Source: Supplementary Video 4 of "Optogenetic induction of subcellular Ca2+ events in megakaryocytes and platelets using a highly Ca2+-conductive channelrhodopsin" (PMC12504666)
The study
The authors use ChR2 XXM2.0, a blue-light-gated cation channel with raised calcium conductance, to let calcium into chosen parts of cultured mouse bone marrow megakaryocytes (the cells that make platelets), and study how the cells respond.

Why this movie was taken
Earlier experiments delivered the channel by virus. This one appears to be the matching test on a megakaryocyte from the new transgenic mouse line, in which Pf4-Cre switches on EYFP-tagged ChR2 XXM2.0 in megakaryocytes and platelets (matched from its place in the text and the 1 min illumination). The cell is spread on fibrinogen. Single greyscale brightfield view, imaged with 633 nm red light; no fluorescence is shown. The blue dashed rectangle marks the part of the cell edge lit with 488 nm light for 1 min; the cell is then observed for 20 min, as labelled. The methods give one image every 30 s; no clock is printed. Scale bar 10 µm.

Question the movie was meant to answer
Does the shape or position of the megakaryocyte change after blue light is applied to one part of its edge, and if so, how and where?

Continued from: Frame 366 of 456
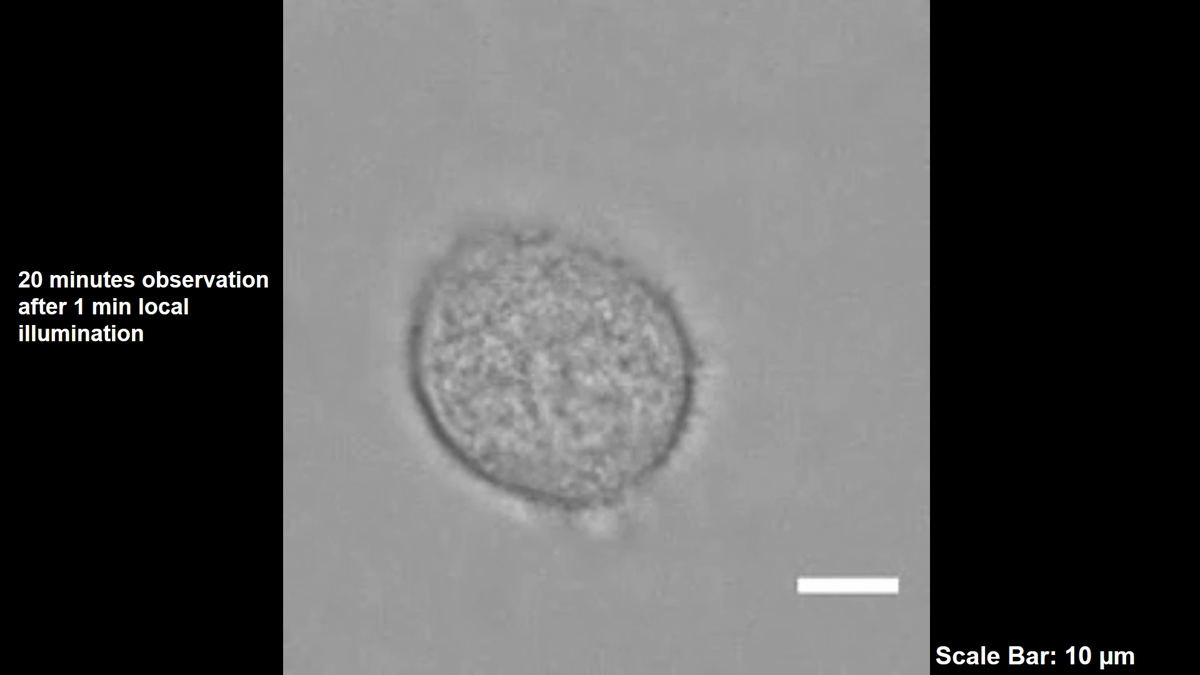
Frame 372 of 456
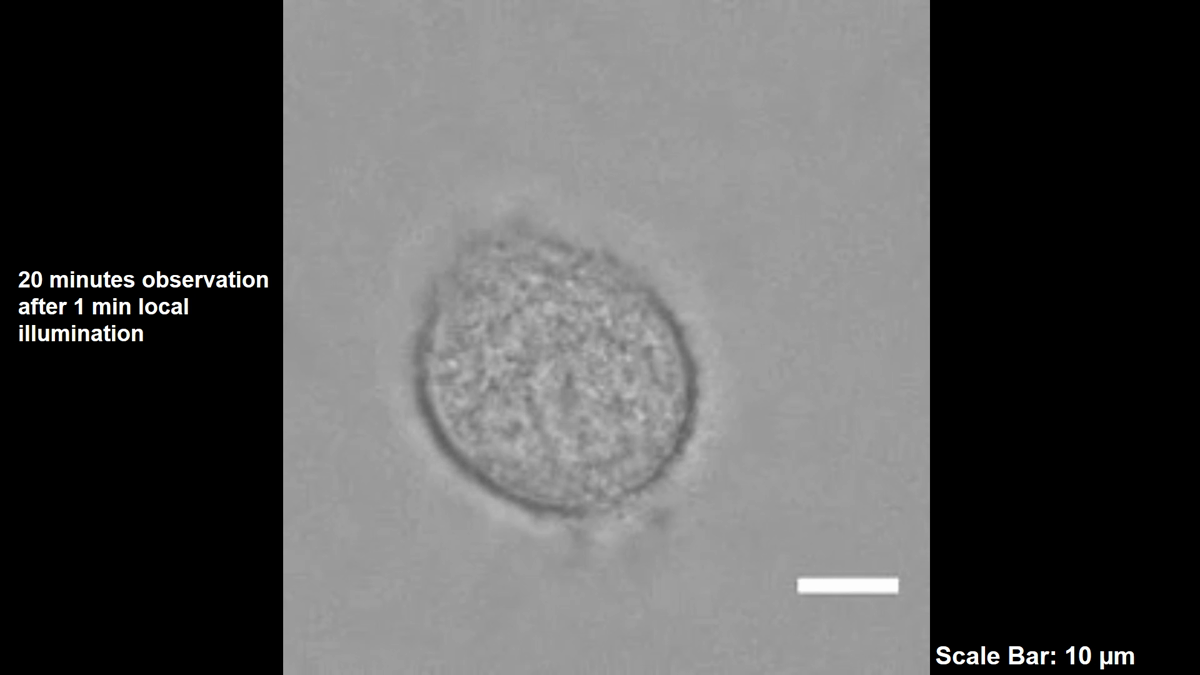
The megakaryocyte keeps shifting, but more slowly at the front: the leading margin and the lit edge advance by about 0.7-0.8 µm. The far margin now withdraws unevenly. One shoulder pulls in by about 1 µm and loses much of its dark rim, the rest of that margin follows by roughly 0.5 µm, and faint ragged material remains outside. This looks like cortex and membrane retracting while some patches stay held to fibrinogen, and extends the break-up seen there last time, although defocus could still soften that rim.

Within the lit stretch, the nearly closed gap opens again to about 4 µm, its contour thin and beaded, so the resealing again fails to hold. The pale patch outside dims and a small dark fleck appears about 2 µm from the edge. Changing focus on a bleb or a ruffle, or shed material, could each explain this. The rest of the lit stretch becomes smoother as its remaining bumps are drawn in. Individual granules change appearance, but the granular pattern as a whole shifts about 1 µm along the path, so the cytoplasm is still carried with the margins.

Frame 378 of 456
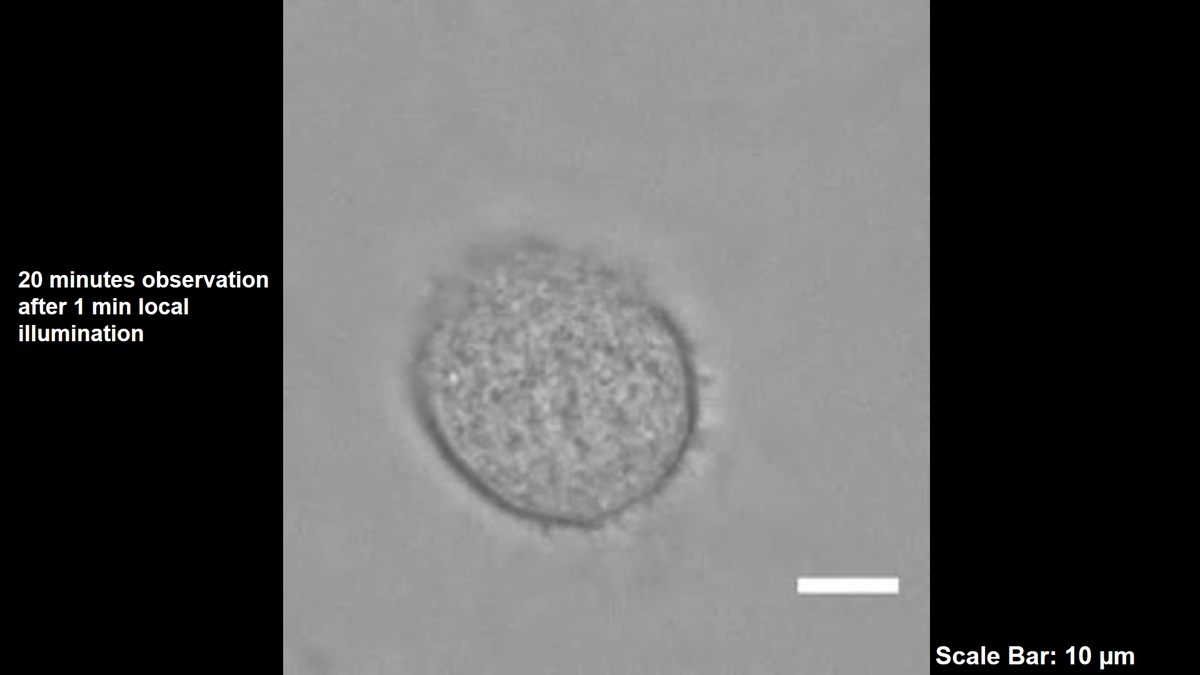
The megakaryocyte moves further along the same path, with the leading margin recovering from its slower step to about 1 µm and the lit edge advancing somewhat less. At the far side, the granular cytoplasm and one shoulder of the rim draw back by roughly 1.5 µm. The granular pattern, including a bright granule near the opposite flank, travels about 1.4 µm the same way. The cell body therefore still moves with its edges, though drift could contribute.

The far margin no longer has a clear rim. A diffuse band and ragged material lie outside the granules, as would fit thin, granule-poor membrane left behind as cytoplasm pulls away, although defocus could also blur it.

Within the lit stretch, the gap closes under a thin, nearly continuous contour, with only a small corner and short spikes left. This is another resealing in the cycle, not proof of lasting repair. The dark fleck outside is gone, favouring a transient ruffle, bleb or focus effect over material stuck to fibrinogen. Fine spikes return at the other end of the lit stretch, so its smoothing was temporary.

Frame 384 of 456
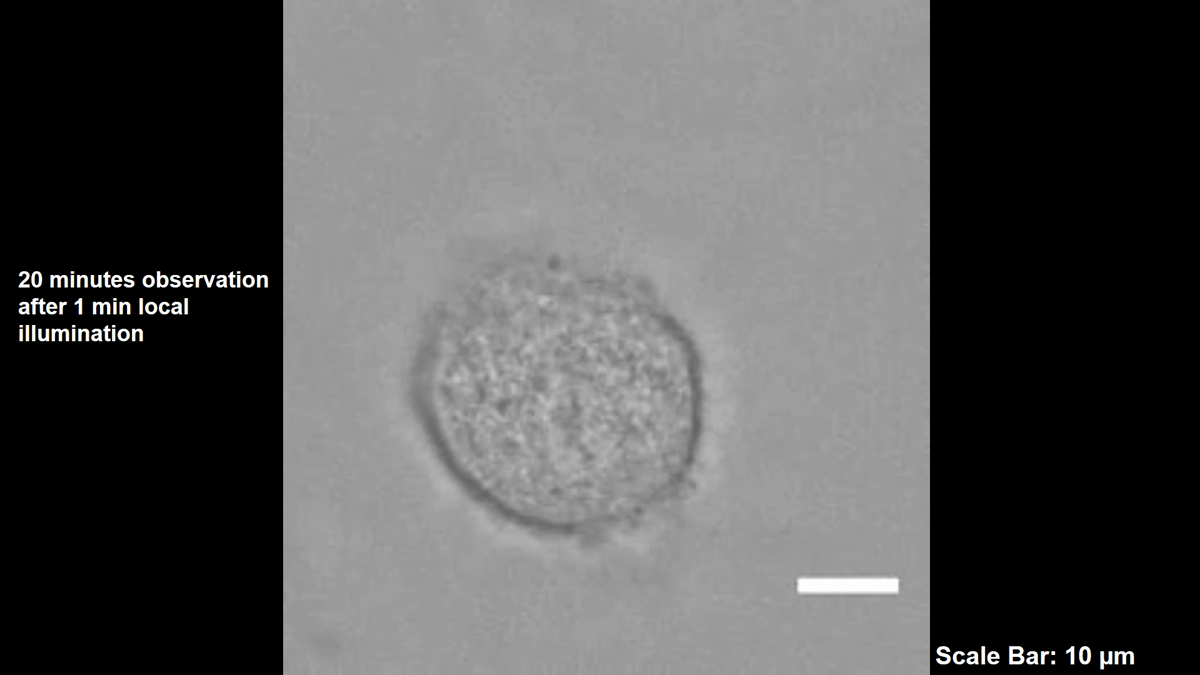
The megakaryocyte continues, but its leading margin slows to about 0.5 µm while the far side withdraws by 1 µm or more. The granular pattern can still be followed and shifts about 1 µm along the path, so the cytoplasm moves with the outline, although drift could contribute.

The lit edge itself bulges outward by roughly 0.8 µm as its dark rim breaks up again. The weakened contour now spans more than 10 µm of the lit stretch, thin and beaded toward the leading margin and ragged farther along, with small knobs and a tuft outside. Pressure-driven blebbing through weakened cortex would fit, although actin ruffling remains possible. This also means that opening can accompany outward movement, so it need not mark the retraction phase.

The other end of the lit stretch loses its spikes, while the opposite flank gains a broader dark rim, perhaps a steeper margin or a focus effect. Behind the withdrawing far side, the diffuse band largely fades and a dark bead, about 1 µm wide, remains at the edge, possibly gathered membrane.

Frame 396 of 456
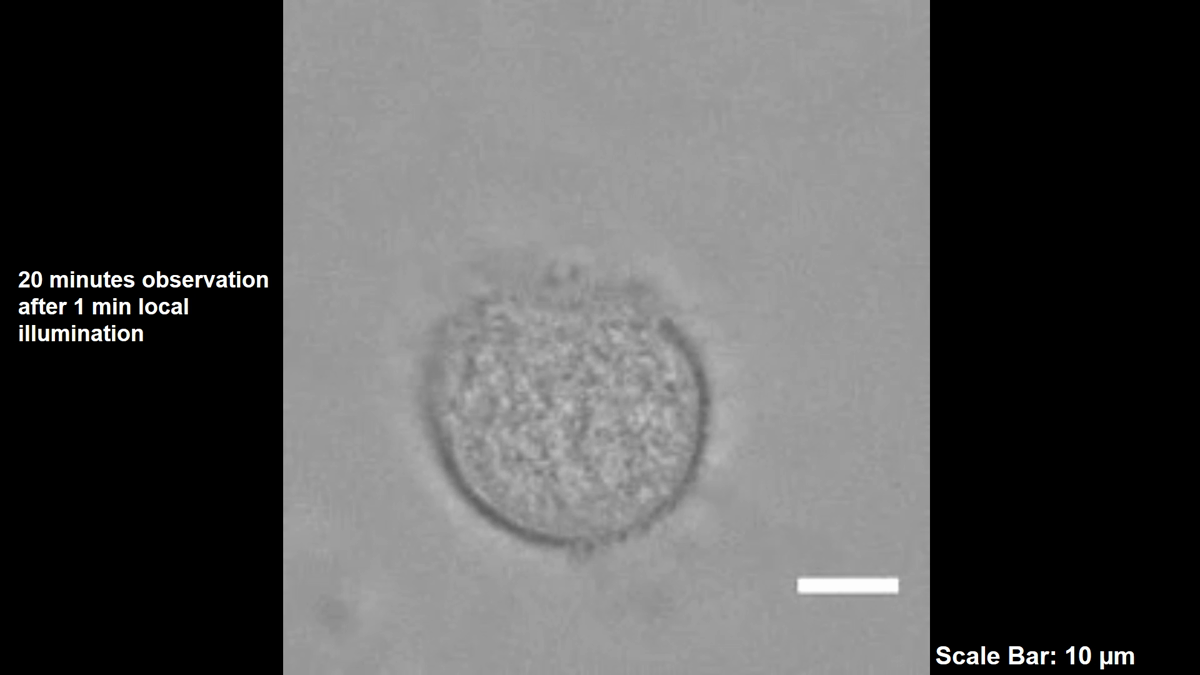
The megakaryocyte keeps shifting, now with a stronger component toward the lit edge. The leading margin advances by roughly 1.5 µm and the lit edge by about 1 µm, while the granular cytoplasm at the far side withdraws by about 2 µm or more, mostly late in the interval. The flank opposite the lit edge moves inward by about 1 µm. The granular pattern travels about 2 µm along the same path, so this is a shared shift of outline and cytoplasm, to which drift could contribute.

The broken sector within the lit stretch now has a rounded, almost continuous rim, with only fine beads and a small tuft near the leading margin. Its bulge has been absorbed as the cell rounds, as would fit cortex re-forming under pushed-out membrane, but earlier closures did not last.

At the far side the granule boundary flattens, and the dark rim ends abruptly at one shoulder. The bead there gives way to a loose cluster of small lumps outside the granules, probably retraction remnants, ruffles or small blebs. Contraction and adhesion release behind the moving body would fit, though neither is measured.

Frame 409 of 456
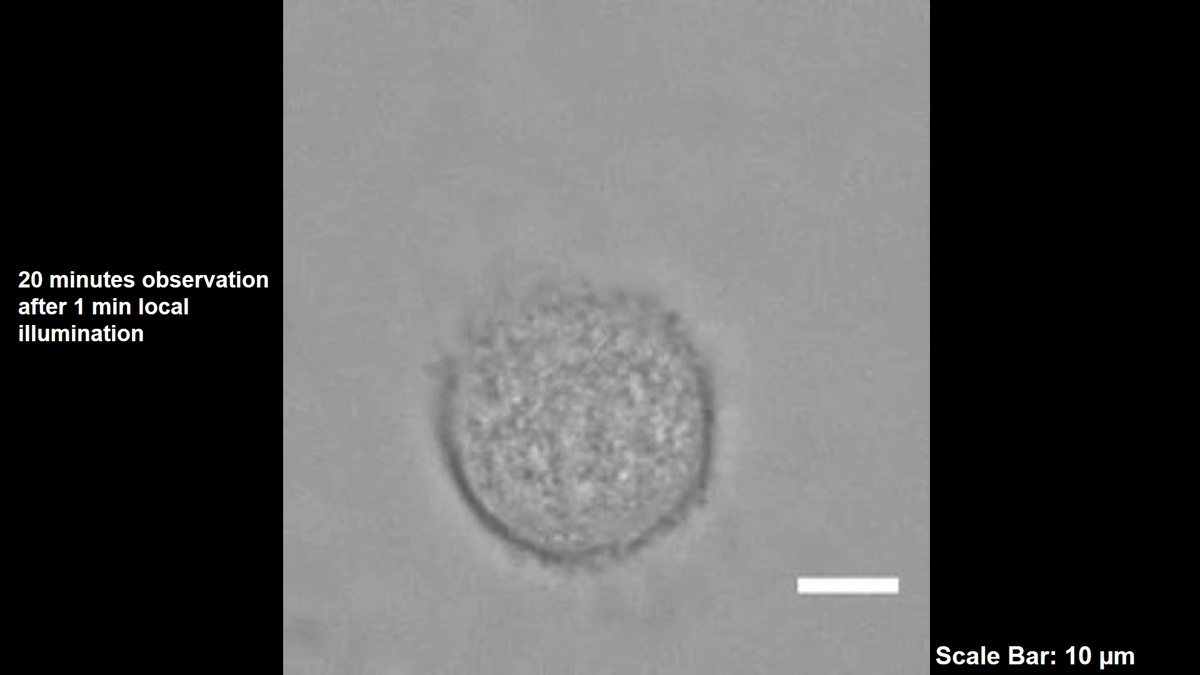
The megakaryocyte advances about 1.5 µm at its leading margin, mostly early in the interval, and about 1.2 µm at the lit edge, but its granular cytoplasm stops withdrawing at the far side. The granules now fill much of the indistinct band behind them, and the small lumps outside largely disappear. The granular body therefore lengthens along the path while the flank opposite the lit edge moves inward by 1 µm or more. The lumps were probably ruffles or small blebs taken back in rather than lasting retraction remnants, though defocus could hide them. Unequal margin shifts argue against drift alone.

The rimless far sector widens. The shoulder where the rim ended abruptly breaks into beads, and on the opposite flank the rim sharpens but ends with a small tuft outside. Weakened cortex there could let granular cytoplasm flow back, but a sloping, thinner margin would look similar.

Along the lit stretch, the rounded contour flattens and turns knobbly, so this closure also fails to hold. Whether calcium entry drives these changes remains untested.

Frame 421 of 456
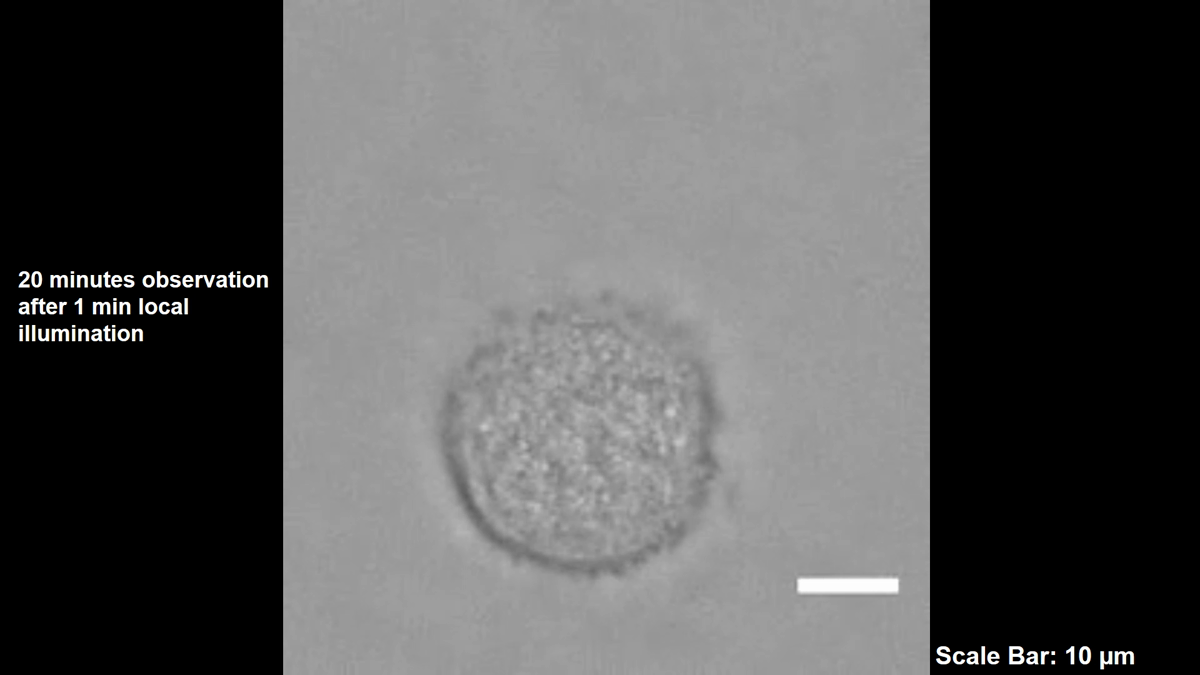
The megakaryocyte keeps moving: the leading margin and the lit edge each advance by about 1 µm, and the granular cytoplasm at the far side later withdraws by roughly 2 µm. The backflow of granules into the far sector was therefore temporary. The far side first forms a thin, scalloped contour with two bumps and a notch, which then breaks into loose tufts outside the retreating granules. Thin membrane ruffling or blebbing, then being left behind as the body contracts, would fit, though focus also changes and drift could contribute.

The lit stretch first bears fine spikes, then knobs and a kink with faint material outside, and its rim becomes fainter than that of the leading margin; the opposite flank barely moves. The sector toward the leading margin stays knobbly and broken, so no lasting cortical repair appears.

Smooth, arc-bounded lobes show briefly in the front half, fitting my earlier placement of the multilobed nucleus there; they probably emerge through a focus change, not nuclear movement.

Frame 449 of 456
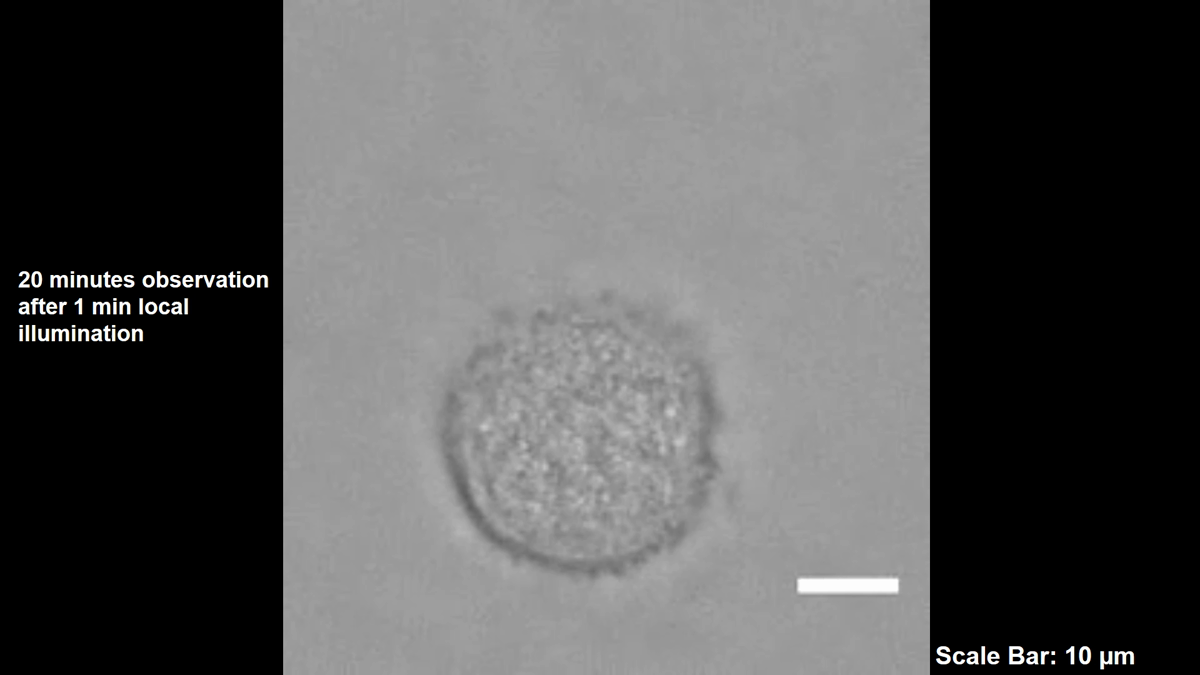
The megakaryocyte shows no change over this interval. The same granules, far-side tufts and knobs along the lit stretch all persist, so this is almost certainly the last recorded image held on screen, and it does not show that the cell has settled.

As an end state, the cell is still nearly round but about 26 µm across, some 2 µm narrower than at the start, so its outline has contracted by roughly an eighth in area, although focus could contribute. Its centre has travelled about 14 µm. This favours displacement of the whole body over spreading, and no broad lamella or proplatelets have formed. The cell ends polarised, with its firmest dark rim on the leading margin just past the ragged end of the lit stretch, a fainter rim along the lit stretch itself, and ragged, probably thin membrane behind the granules. Far-side contraction with adhesion release would fit.

The path runs roughly 40° off the direction the lit edge faced. Loose steering by local calcium entry is possible, but without a pre-light baseline, unlit control or fixed landmark, spontaneous migration and some drift remain possible.

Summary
The megakaryocyte adheres to fibrinogen mainly through integrin αIIbβ3, and its shape depends on the balance of actin protrusion, adhesion and myosin contraction. Light-gated calcium entry could tip that balance locally. No clock is shown; times below assume the 20 min series spans frames 305-425, with a new image about once a minute.

Frames 153-305 show a compact, round cell and are one held image. By frame 324 (about 3 min) the far margin withdraws and the cell is moving. It then travels in far-side withdrawals and front advances of unequal size through frames 336, 360 and 384 (about 5, 9 and 13 min), carrying its granules along without turning. By about 12-13 min the far margin has lost its clear rim. Around 17 min granular cytoplasm briefly fills this sector, then retreats by about 19 min. Total displacement is about 14 µm, about 0.7 µm/min. The cell narrows from about 28 to 26 µm, without broad lamella or proplatelets. Contraction with adhesion release would fit, but neither was measured.

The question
Partly. The megakaryocyte's position changes clearly: frames 153, 336, 360, 384 and 449 show it displaced by about half its diameter. It stays nearly round and becomes slightly smaller, its far margin becomes ragged, and the lit stretch, mainly toward one end, repeatedly breaks and bulges.

The net path runs roughly 40° away from the direction the lit edge faces, toward the ragged end of that stretch. The firmest final rim lies on the leading margin beyond the lit sector. Without a pre-light baseline, unlit control, calcium signal or fixed landmark, the movie cannot show that light caused or steered the movement. Drift is an unlikely full explanation, because the edges move unequally and two faint background specks do not follow the cell, but those may float. In companion recordings from this study with 3 min of light, one cell moved toward its lit edge by roughly 15-20 µm, while a cell loaded with the calcium chelator BAPTA hardly moved. This fits a calcium-dependent response, but each is a single cell.

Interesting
First, the cell moves without a broad lamella while its outline contracts. This could be contraction-driven, amoeboid-like migration. In migrating T cells, calcium entry activates calpain at the trailing edge and releases adhesions (PMC2994845); whether that happens here is unknown. Confidence is moderate, limited by drift. Fiducial beads, traction imaging and blebbistatin would test it; light on different sectors and sham illumination would test steering.

Second, the edge within the lit stretch repeatedly opens and reseals (frames 336-421), sometimes while bulging. This could be blebbing where cortex detaches and re-forms, or actin ruffling. Blebs typically expand within 10-30 s and retract over 1-2 min (PMC4632591), so images about a minute apart would miss most of a cycle. I am confident of the recurrence, not the mechanism. Faster imaging of membrane with F-actin should separate them: new blebs initially lack actin, ruffles do not.

Third, the initial granule-rich and smoother zones even out, with granular texture about equal front and back by frame 366 (about 10 min). Granules may redistribute, the cell may roll, or focus may change. The demarcation membranes may also reorganise: in a companion recording, labelled channel in these membranes gathers toward the lit edge even when soluble fibrinogen blocks migration. Confidence in the cause is low. Three-dimensional imaging of labelled granules, membranes and nucleus would distinguish these, and a cell-wide calcium rise could be tested with a red-shifted indicator.

